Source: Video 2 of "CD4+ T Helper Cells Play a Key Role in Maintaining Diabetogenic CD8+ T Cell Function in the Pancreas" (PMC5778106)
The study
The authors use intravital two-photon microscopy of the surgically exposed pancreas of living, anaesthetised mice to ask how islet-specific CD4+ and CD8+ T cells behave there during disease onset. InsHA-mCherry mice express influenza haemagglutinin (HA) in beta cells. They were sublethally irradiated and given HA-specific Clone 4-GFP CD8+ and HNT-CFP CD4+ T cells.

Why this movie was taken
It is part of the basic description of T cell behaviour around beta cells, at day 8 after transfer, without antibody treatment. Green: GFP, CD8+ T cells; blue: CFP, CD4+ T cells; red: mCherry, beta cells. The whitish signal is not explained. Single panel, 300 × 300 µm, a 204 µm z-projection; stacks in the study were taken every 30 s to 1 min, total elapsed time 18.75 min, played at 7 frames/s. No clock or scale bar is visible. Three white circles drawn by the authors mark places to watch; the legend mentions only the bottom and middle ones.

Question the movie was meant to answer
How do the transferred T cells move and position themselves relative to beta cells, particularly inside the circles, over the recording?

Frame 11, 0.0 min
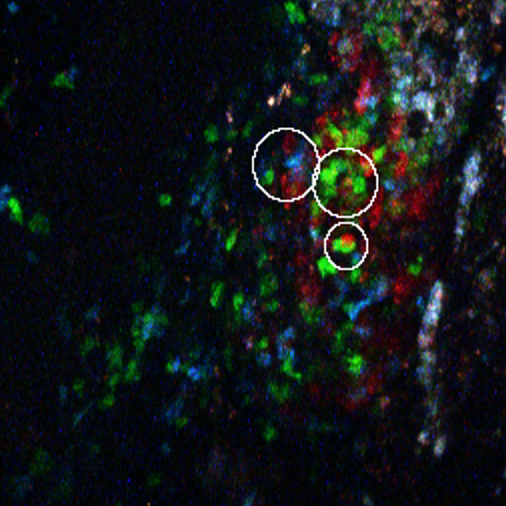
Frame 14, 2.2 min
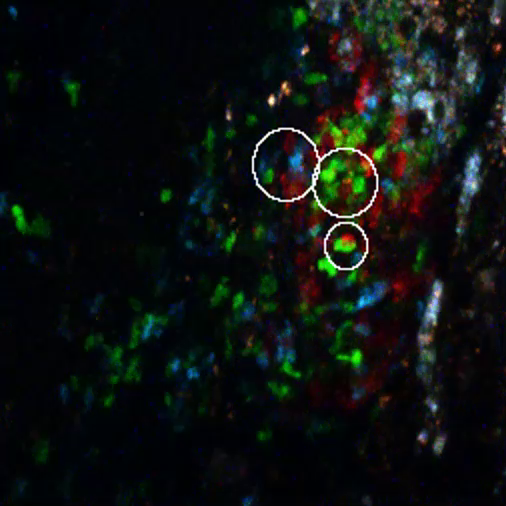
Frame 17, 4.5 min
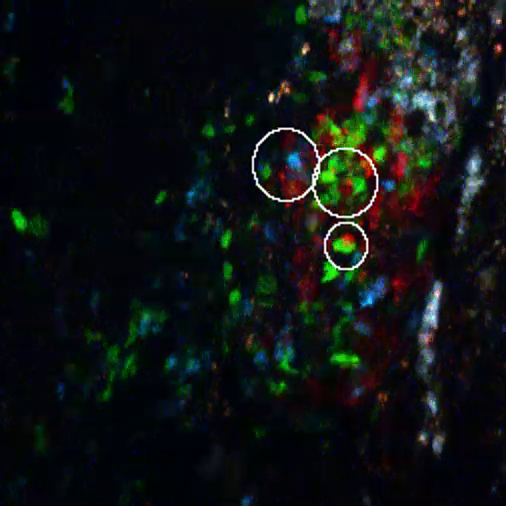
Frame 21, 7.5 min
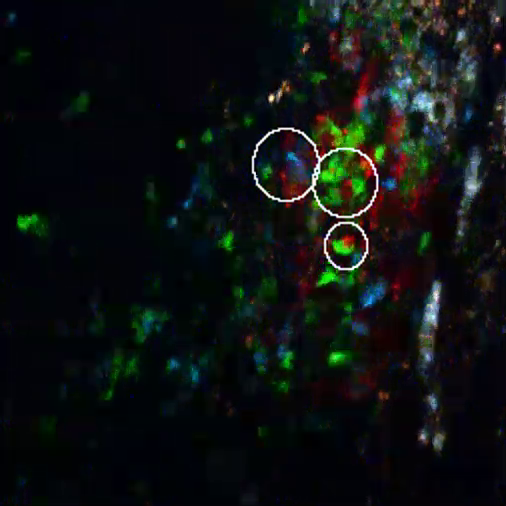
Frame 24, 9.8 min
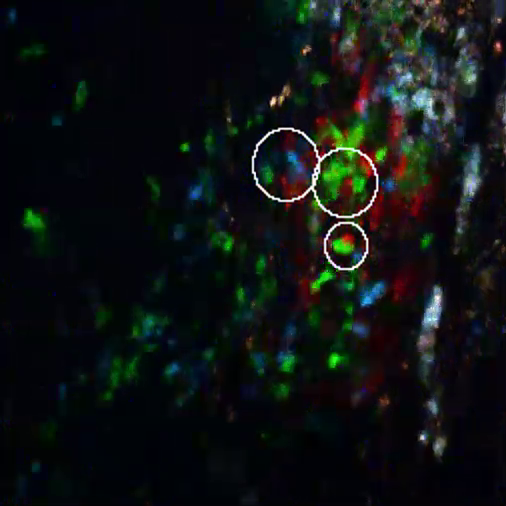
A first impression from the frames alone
Neighbouring CD8+ cells take opposite courses: one holds its target throughout while the other detaches and walks away. Frames: the circled CD8+ cell stays against one mCherry-positive body in every frame. The CD8+ cell almost touching the circle forms a point, becomes a narrow-waisted bar, gathers into a wedge and ends about 23 µm away. Local tissue, depth and chemokines should be similar for both, so local crowding or confinement alone explains the holding poorly. Inference: each cell's own contact decides, for example an antigen-bearing target against none, or the second cell finishing an encounter that began before recording. If it was leaving a target, this would be contact termination caught live.

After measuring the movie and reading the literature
One T cell stays, its neighbour creeps off
In a diabetic mouse pancreas, one killer T cell stays beside an insulin-cell body for 19 minutes while one neighbour creeps about 23 µm away, but that neighbour was never visibly attached to the same target and drifts onto other, dimmer islet signal, so no release from a target was shown.

What cannot be tested comes first. No unprojected stack, antigen blockade or signalling reporter is available, so why one killer T cell stays and another goes is open. The evidence is 1 pair of cells in 1 movie.

The movements are real. The circled CD8+ cell shifts 1.5 µm net in 18.75 min and abuts its red body in 26 of 26 frames; the neighbour shifts 23.3 µm, stretching from 12.9 to 18.6 µm and narrowing to 5.8 µm. Drift is at most 0.53 µm, and a second segmentation agrees.

'Detaches' is not supported. The neighbour starts 7 µm, edge to edge, from the circled cell, with little red around it, and in 13 of 13 frames from 24 on lies within 0.6 µm of a dim mCherry patch that was there beforehand. If anything it approaches beta-cell signal, in projection. Against me: small red spots lay 2.4-4 µm away in the first frames, and its red/green ratio was already 0.15-0.18, above 0.083 in isolated, dimmer CD8+ cells, so faint overlying mCherry is possible. Red under its sites falls again by frame 36, so it may only be crossing the patch.

Nor is it a brisk walker: 20 of 25 steps are below the paper's 3 µm/min limit, close to the islet CD8+ average. Yet its net displacement is the largest of 10 full tracks, so it is the extreme of a small sample.

The circled contact also changes: overlap with the red body falls to almost nothing at half-maximum. Most is a ~2 µm retreat of the red edge with some dimming; I do not claim loosening.

Repeats: 1 of 3 close pairs in S2 diverges, 0 of 1 in S1, where both cells moved and the pair lies at the islet edge. S3, S4 and S6 cannot test contact in the frames inspected; S5 was not opened.

The paper reports the circled contact and arrest distributions, not the neighbour; all four main figures were viewed. Mixed behaviour is established: PMC3009738 found variable CD8+ speeds around islets and only a minority of prolonged beta-cell contacts, some over an hour. PMC5990596 shows that CXCR3 also slows CD8+ cells in islets, so contact is not the only brake. What is left as new is one juxtaposed pair.

Best reading, by default: ordinary variation among slow CD8+ cells, about 70%.

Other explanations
1. End of a contact begun before recording (first reader): ~12%. For: a 2.25 min pause, then elongation and movement; red/green ratio 0.15-0.18 against 0.083 in isolated cells; dim red spots 2.4-4 µm away in frames 11-14. Against: low ring red, a 7 µm gap to the circled cell, later movement onto more mCherry. An unlabelled antigen-presenting cell is possible: ~45% of Clone 4 cells touch such cells in fixed exocrine tissue (Fig 2D).
2. Different depths, so not true neighbours: ~35%, not exclusive. 2D separation 15.7 µm within 204 µm; untested.
3. Confinement or crowding holds the circled cell: ~15%, not exclusive. For: other CD8+ cells are as still (net 0.7 µm at (358,183), 2.4 µm at (379,153)). Against: the neighbour moves freely 15.7 µm away in projection. Untested.
4. Artefact (drift, splice, identity swap): <3%. Drift <=0.53 µm; position and area continuous.
5. Declining circled overlap: rotation/rounding or red-object shrinkage ~50%, red dimming plus compression ~45%, contact loosening ~5%. Two of three checked red regions also dimmed (19 to 16, 21 to 16), one did not.

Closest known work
Nearest, passages read: PMC3009738. CD8+ T cells around islets of live mice, tracked in 3D: variable speeds, only a minor fraction with prolonged beta-cell contacts, some over an hour. Same: holders and non-holders coexist. Differs: P14 T cells against GFP-labelled islets; no adjacent pair singled out. Left as new: only the juxtaposition of one such pair, an anecdote.
PMC5778106 (source, opened): arrest distributions in this model.
PMC5990596 (passages read): same group and model; islet CD8+ motion is confined, and CXCR3 blockade raises speed in islets. Differs: chemokine rather than individual contacts.
PMC4011687 (passages read): in vitro, CTL attachment depends on antigen and ranges from short to prolonged; skin keratinocytes.
PMC7369940 (passages read): CTLs on islet allografts nearly stationary in vivo, median displacement ~5 µm.
PMC7375811 (passages read): granzyme B reporter CTLs; no direct match.
PMC4983548 (passages read): review of islet imaging.
PMC3248300 (not in the open collection): not tested.
PMC7793284, PMC10371334, PMC7614748: search abstracts only, leads and not tests.

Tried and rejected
Drift or splice: rejected. Identity swap of the neighbour: judged unlikely from continuous position and area. Neighbour touching the circled red body at the start: not found, while the same measure gives zero gap for the circled cell. Uptake of beta-cell material by the neighbour (red/green 0.15 to ~0.22): the patch it enters is already red, so overlay suffices. Peeling of the circled contact: trend real in pixels, but mainly in the red edge and ~2 µm, so not claimed. Peak-based tracking did not give a full track for the neighbour; ranking uses area-based tracks (10 full tracks), which recover both cells. A check tracking crashed and was rerun in a check. Not run: brightness-matched GFP bleed-through test; Video S5 not opened (legend lists green and blue only).

